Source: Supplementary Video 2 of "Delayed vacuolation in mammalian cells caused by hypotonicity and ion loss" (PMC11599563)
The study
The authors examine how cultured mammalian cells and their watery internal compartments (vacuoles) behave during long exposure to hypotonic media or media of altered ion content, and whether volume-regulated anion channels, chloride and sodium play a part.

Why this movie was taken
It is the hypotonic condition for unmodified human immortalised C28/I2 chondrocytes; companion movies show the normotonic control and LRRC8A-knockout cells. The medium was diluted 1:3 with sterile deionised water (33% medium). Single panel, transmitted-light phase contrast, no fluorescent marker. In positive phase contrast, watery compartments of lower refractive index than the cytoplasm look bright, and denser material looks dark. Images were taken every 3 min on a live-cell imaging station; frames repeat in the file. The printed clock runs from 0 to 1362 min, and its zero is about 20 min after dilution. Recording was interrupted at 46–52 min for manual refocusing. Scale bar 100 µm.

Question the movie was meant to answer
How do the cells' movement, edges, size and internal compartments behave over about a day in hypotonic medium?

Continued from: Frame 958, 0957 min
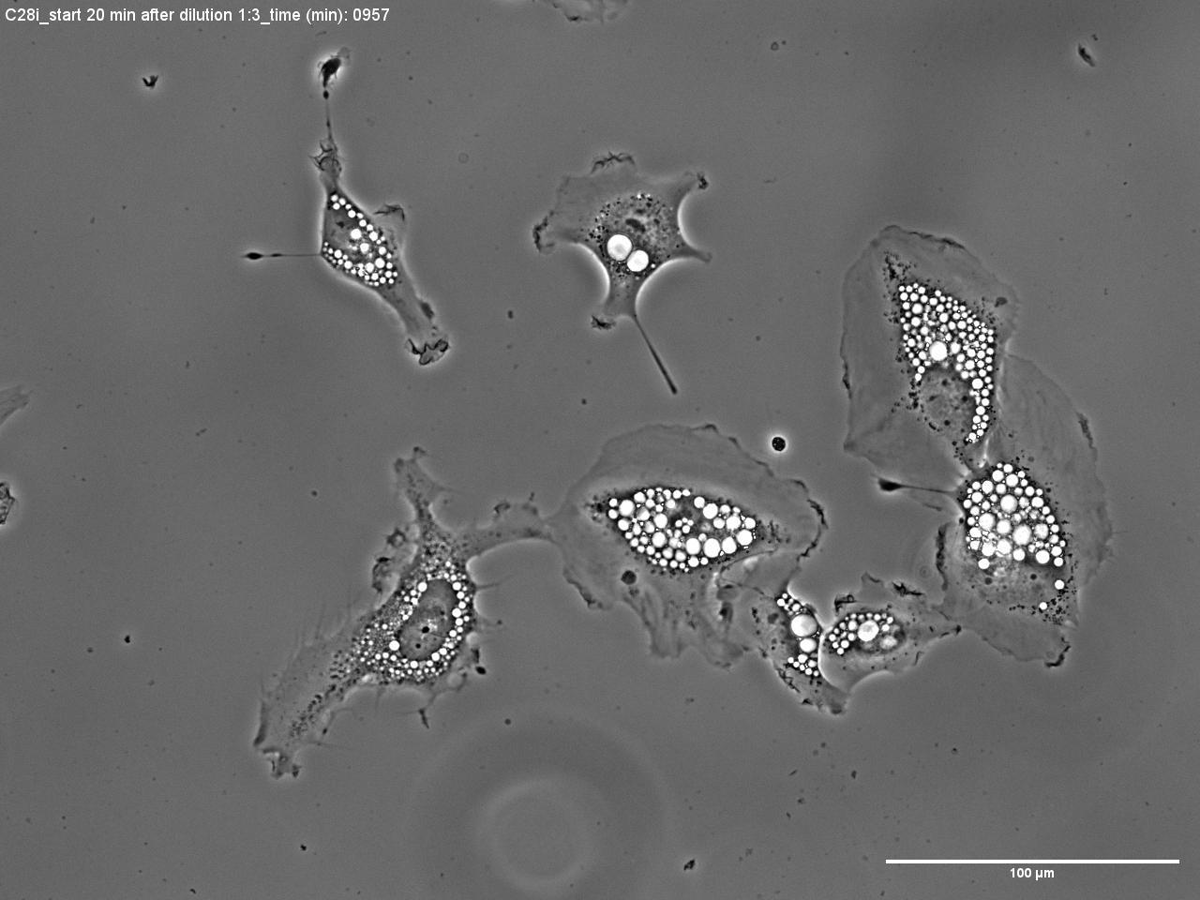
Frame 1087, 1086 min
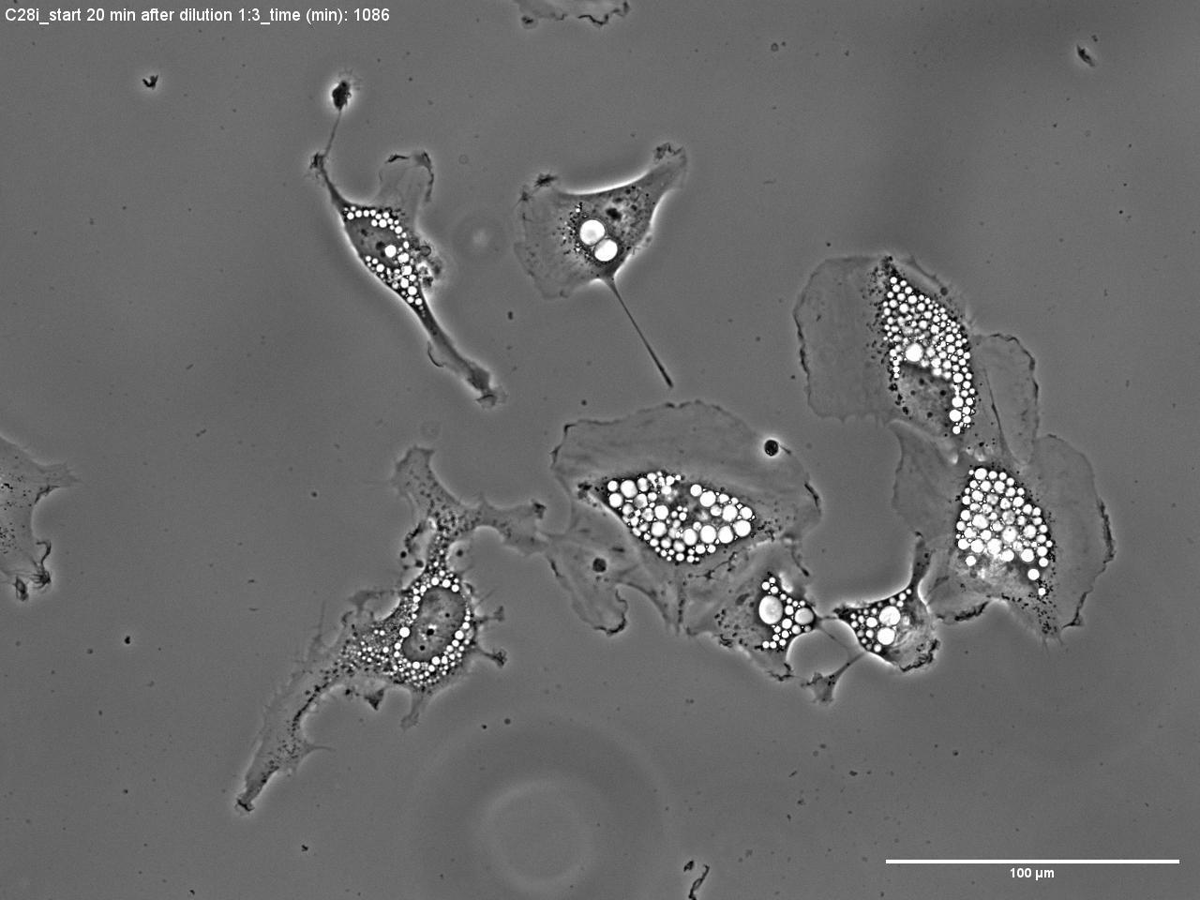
The chondrocytes keep resorbing stranded processes and assembling fronts elsewhere, while their vacuoles stay level over these two hours. The right cell takes back or loses its swollen-tipped stalk by about 990 min, then a ruffled lamella climbs that same margin to the upper right cell by about 1044 min; local actin assembly probably replaces a contracting arm. The upper right cell pushes a broad lamella away from it as its lower corner withdraws.

The mounded and small cells draw apart from about 990 min but stay joined by thin strands. The mounded cell then contracts to a concave-edged body, leaving a tethered foot, while the small cell spreads. As the bodies flatten, each shows several separate large vacuoles, which argues that earlier merging was mostly overlap.

The star-shaped cell trades several arms for a wide lamella and one opposing arm across a taut edge, still anchored by its thread and keeping both vacuoles. The upper left cell loses its side arm's remnant and fans out an opposite lamella.

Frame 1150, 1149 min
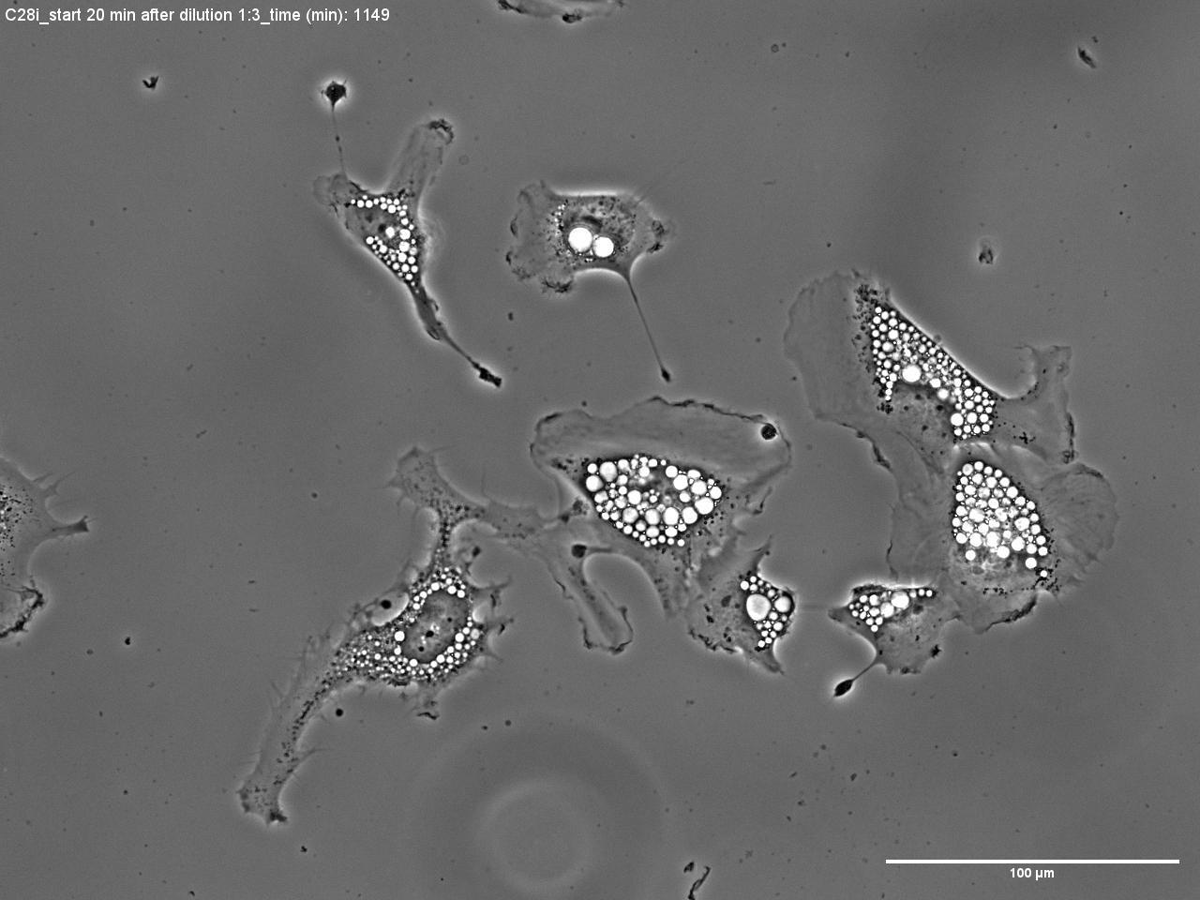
The chondrocytes keep trading anchored arms for new lamellae, while their vacuoles show no clear growth. The right cell folds back its margin facing the central cell into a dense ruffled edge by about 1107 min, then spreads a thin lamella there again by 1149 min. Actin assembly probably resumes after a brief failure of adhesion. The central cell's upper lamella spreads past a cell-free dark bead about 5 µm wide that lay at its edge, so it is taking the bead up or riding over or under it.

The mounded cell draws in its upward spike by about 1119 min and spreads a lamella the opposite way. Its tethered foot condenses to a bead on a stalk, while its link to the small cell thins almost to nothing, probably under contraction. The upper right cell turns its vacuole field along a taut flank as its neighbouring lamella becomes an arm.

The star-shaped cell loses its upper arm mostly after 1137 min, a speed that suggests adhesion release, yet keeps both vacuoles. The upper left cell reduces its old upper process to a thread and lengthens the lamella beside it.

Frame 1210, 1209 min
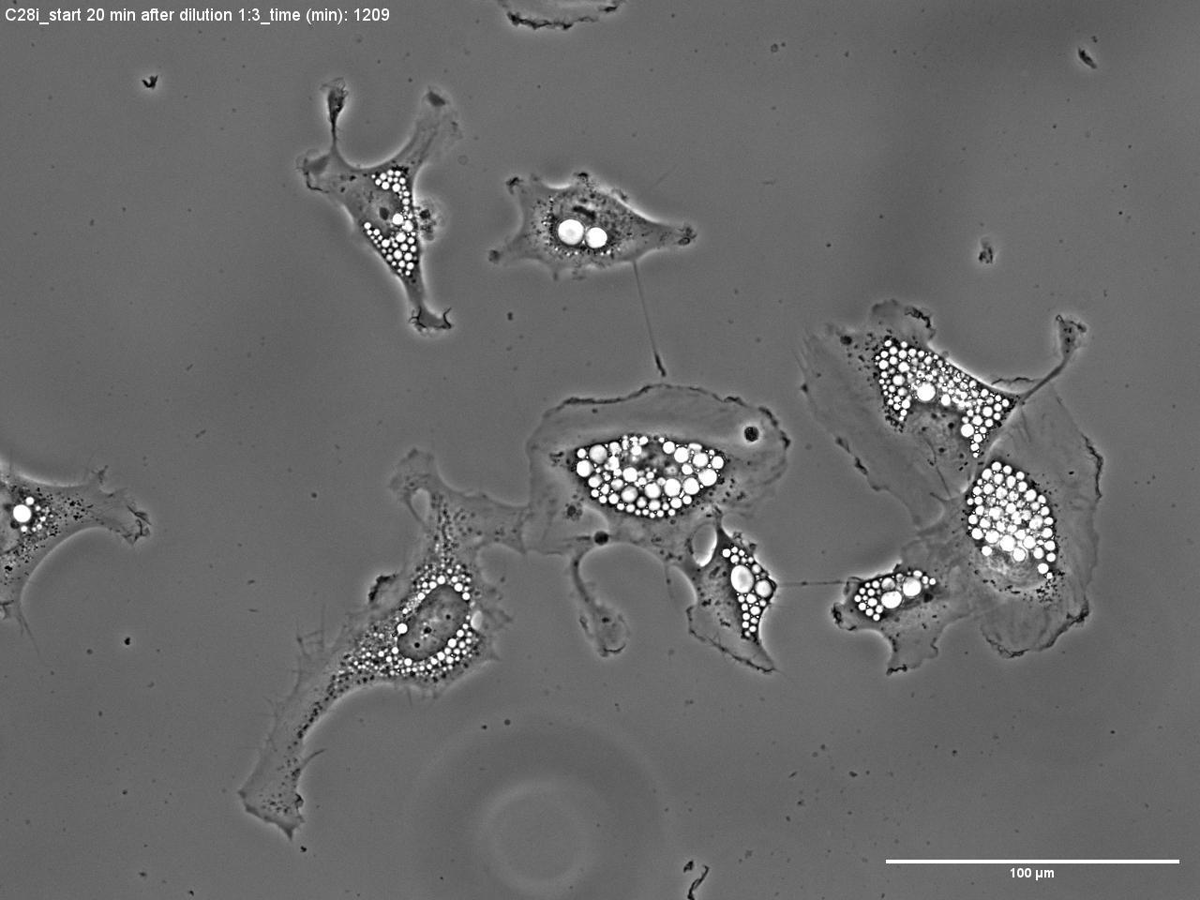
The chondrocytes are swapping one side's lamella for another's, while their vacuoles show no clear growth. The right cell pulls back the lamella it had re-spread toward the central cell by about 1179 min and widens a ruffled one on its opposite side. The upper right cell's neighbouring arm meanwhile collapses to a stalk with a swollen tip; from about 1200 min a new ruffle breaks out at its granule-rich corner. Local contraction probably frees membrane and actin for these fronts.

The mounded cell takes in its tethered foot after about 1200 min. Its link to the small cell, which I described at 1149 min as thinning almost to nothing, instead stands out as a straight, probably taut thread as the small cell narrows. The upper left cell draws in its lower tail, while its upper thread thickens, suggesting that cytoplasm re-enters a still-connected process. The star-shaped cell trades its left lamella for pointed arms, keeping both vacuoles.

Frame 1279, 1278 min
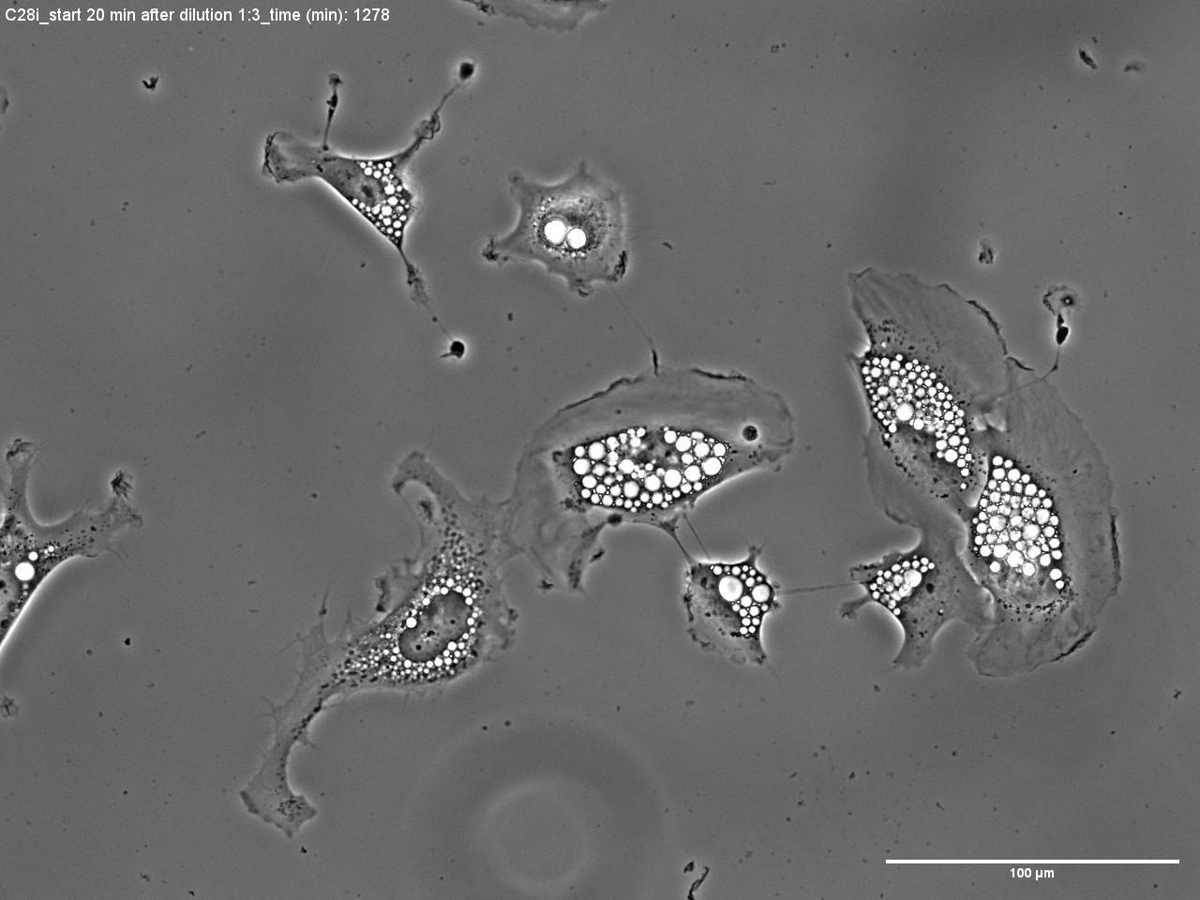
The chondrocytes are committing to single new fronts and stranding their old arms, while the vacuole fields of the central and upper right cells gain about a tenth in area. Slow filling may continue, though vacuoles unstacking as the cells re-spread would look the same. The upper right cell turns its granule-rich corner ruffle into a broad fan by about 1245 min, as its former side lamella withdraws and its stalk thins to a beaded thread. Actin assembly at one front probably competes with the older ones for membrane and actin.

The small cell's broad connection to the central cell narrows to two taut strands by about 1245 min as its body becomes compact, and the central cell spreads a lamella over the base of its hooked tail. The star-shaped cell loses its pointed arm abruptly between about 1254 and 1266 min, suggesting adhesion release, and keeps both vacuoles. The upper left cell drains two arms into beaded threads, then fans out a lamella late; its upper thread thins again, so the refilling I suggested at 1209 min did not last.

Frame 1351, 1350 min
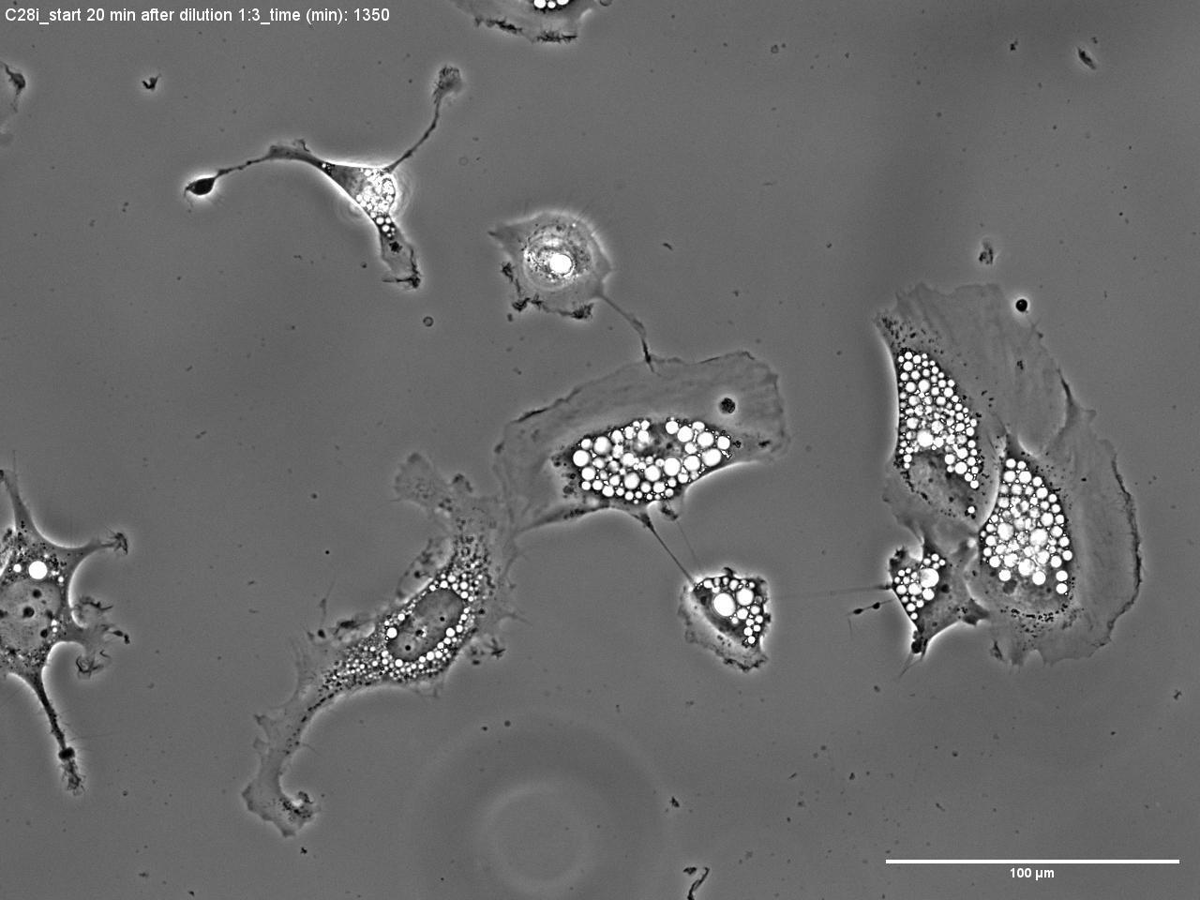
The chondrocytes contract around their vacuoles and drain old arms, while vacuole area in the central and upper right cells stays level over this hour. Nearly 23 hours after dilution their edges stay active and they remain vacuolated.

The star-shaped cell thickens into a domed body: its two vacuoles begin to overlap by about 1290 min and form one bright patch by about 1320 min, before it draws in most of its arms and gains a broad bright halo. Stacking in the taller cell is likelier than fusion, which cannot be excluded. Its fine link to the central cell thickens into a tail from about 1344 min, probably as cytoplasm flows into it.

The upper left cell's new lamella drains to a stalk with a swollen tip by about 1326 min; its lower tail then retracts, crowding the vacuoles. The mounded cell strands a bead and compacts against its neighbours. The central cell absorbs its hooked tail into a smooth edge, and the upper right cell's beaded thread disappears, leaving a bead. Adhesion release under actomyosin tension probably underlies these losses.

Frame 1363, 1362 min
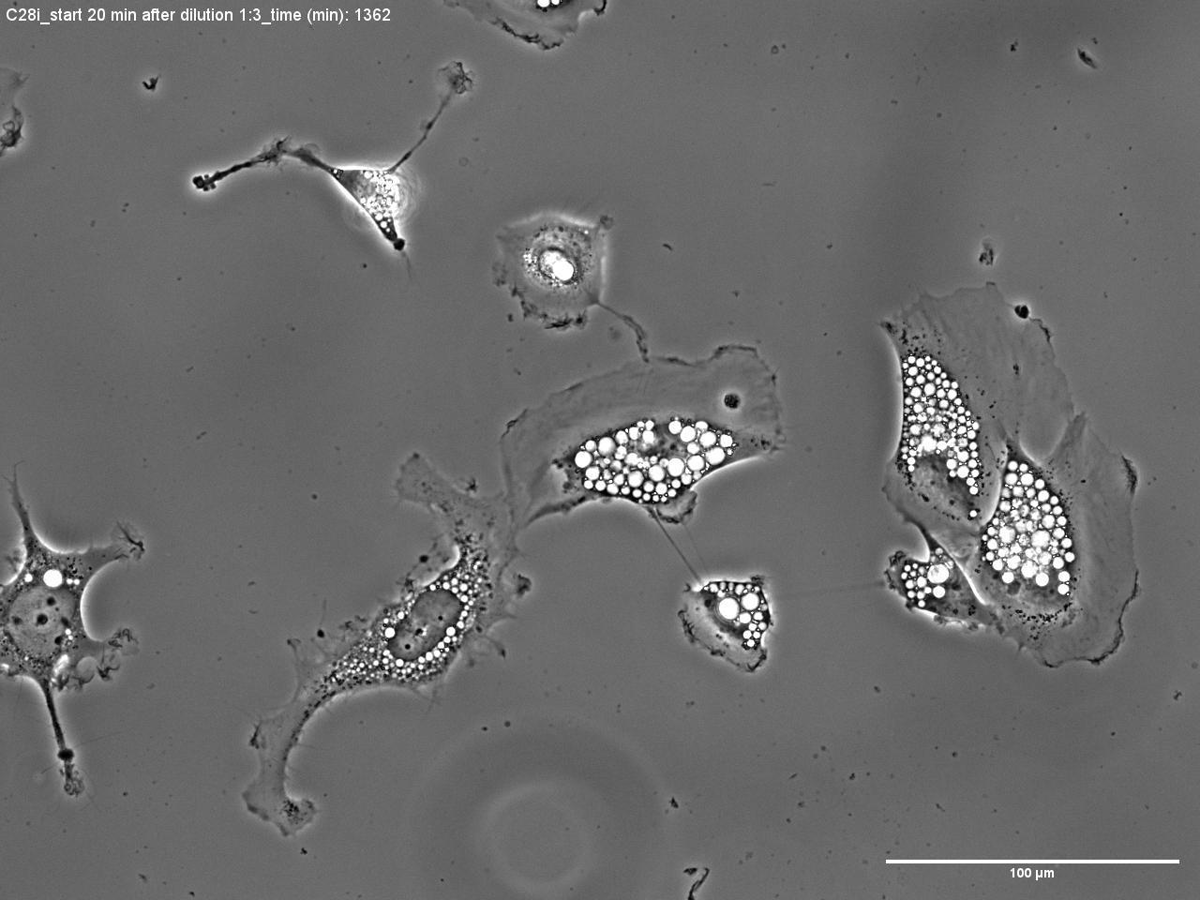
The chondrocytes end the recording still contracting and re-protruding around vacuoles that show no clear growth over these 12 minutes. The mounded cell changes fastest: it pulls in its lower spike within about 3 minutes and its beaded thread by 1356 min, then ruffles both margins as a gap opens beside the right cell. Such speed suggests adhesion release under stored tension.

The upper left cell loses its lower foot, leaving a pointed tip, and its body becomes more compact and bright. Its stalk's swollen tip collapses late to a ruffled thread, probably as cytoplasm drains back. The central cell pushes a small ruffled lobe from its lower margin.

The star-shaped cell's merged bright patch resolves into two lobes, which strengthens stacking over fusion. After nearly 23 hours, dilution has thus left persistent vacuoles without stopping protrusion and retraction at the edges; how far it slows travel needs the normotonic control.

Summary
Chondrocytes balance water entry against ion loss at the plasma membrane, while their internal compartments can take up ions and water of their own. Recording began about 20 min after dilution, so it missed the fastest swelling. Several cells already held vacuoles, with retracted, spiky edges. By about 54 min most had re-spread broad lamellae. Between 54 and 345 min vacuoles multiplied and enlarged around the nuclei: their summed projected area doubled in the central cell (about 155 to 315 µm²) and tripled in the upper right cell (about 60 to 205 µm²).

Filling then slowed but continued. The upper right cell reached about 350 µm² by roughly 800 to 880 min and levelled off; the central cell reached about 440 µm² by 690 min and 510 µm² by the end. The lower left cell rose only from about 90 to 130 µm², so cells differ. In the central cell the vacuole count fell from about 67 to 50 after 462 min as the median diameter rose from 2.3 to 3.2 µm. Some fusion with net water entry fits; overlap also lowers counts. Throughout, cells built ruffled fronts, released old adhesions and left beaded threads.

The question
Largely answered. Movement: edges advance and withdraw all day, but the cells travel little. Their footprints overlap by a median of 0.78 after one hour, against 0.46 in the normotonic movie, and vacuole clusters shift about 3 to 9 µm per hour, against about 13 µm for the few vacuole-bearing control cells I could follow. Edges: spiky at 0 min, broad and ruffled in many cells by 54 min. Compartments: clusters of many vacuoles persist and expand, whereas most normotonic cells have none and a few carry one huge or several small vacuoles.

Size is partly resolved. The area covered by cells rises by about a quarter within 3 h, then stays level; phase contrast gives neither height nor volume, so regulatory volume decrease cannot be judged. In suspension this line recovers volume only partly within an hour of a milder dilution [PMC7691427]. Nothing here reports chloride, sodium or LRRC8A, and the hypotonic knockout movie was not examined.

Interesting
1. Vacuole patterns stay characteristic of each cell. The star-shaped cell keeps two large vacuoles, about 8 and 6.5 µm wide, and loses its small ones by about 460 min, while the upper right cell carries scores of small ones. Limited fusion or different compartment identities could explain this. I am confident of the pattern, not the cause. LAMP1 and Rab markers, loaded dextran and PIKfyve inhibition would test it; the endolysosomal channel TRPML2 responds to hypotonicity in other cells [PMC7673730].

2. None of the eight tracked cells divides or dies over nearly 23 hours, whereas several cells in the normotonic movie round up and divide between about 200 and 355 min alone. Dilution, including its loss of nutrients, may slow the cell cycle, but eight cells are few. EdU labelling or a FUCCI reporter, with an isotonic diluted medium as control, would separate the causes.

3. Cells handle debris as well as making it. Retracting arms become beaded threads with swollen tips, some left behind, plausibly by tension-driven pearling. The upper left cell draws a granular body over itself between about 36 and 174 min, which disperses by 246 min as its vacuoles multiply, and the central cell later spreads past a 5 µm bead. Uptake is likely but not shown. Membrane labelling, pH-sensitive dyes and confocal sections would decide it.

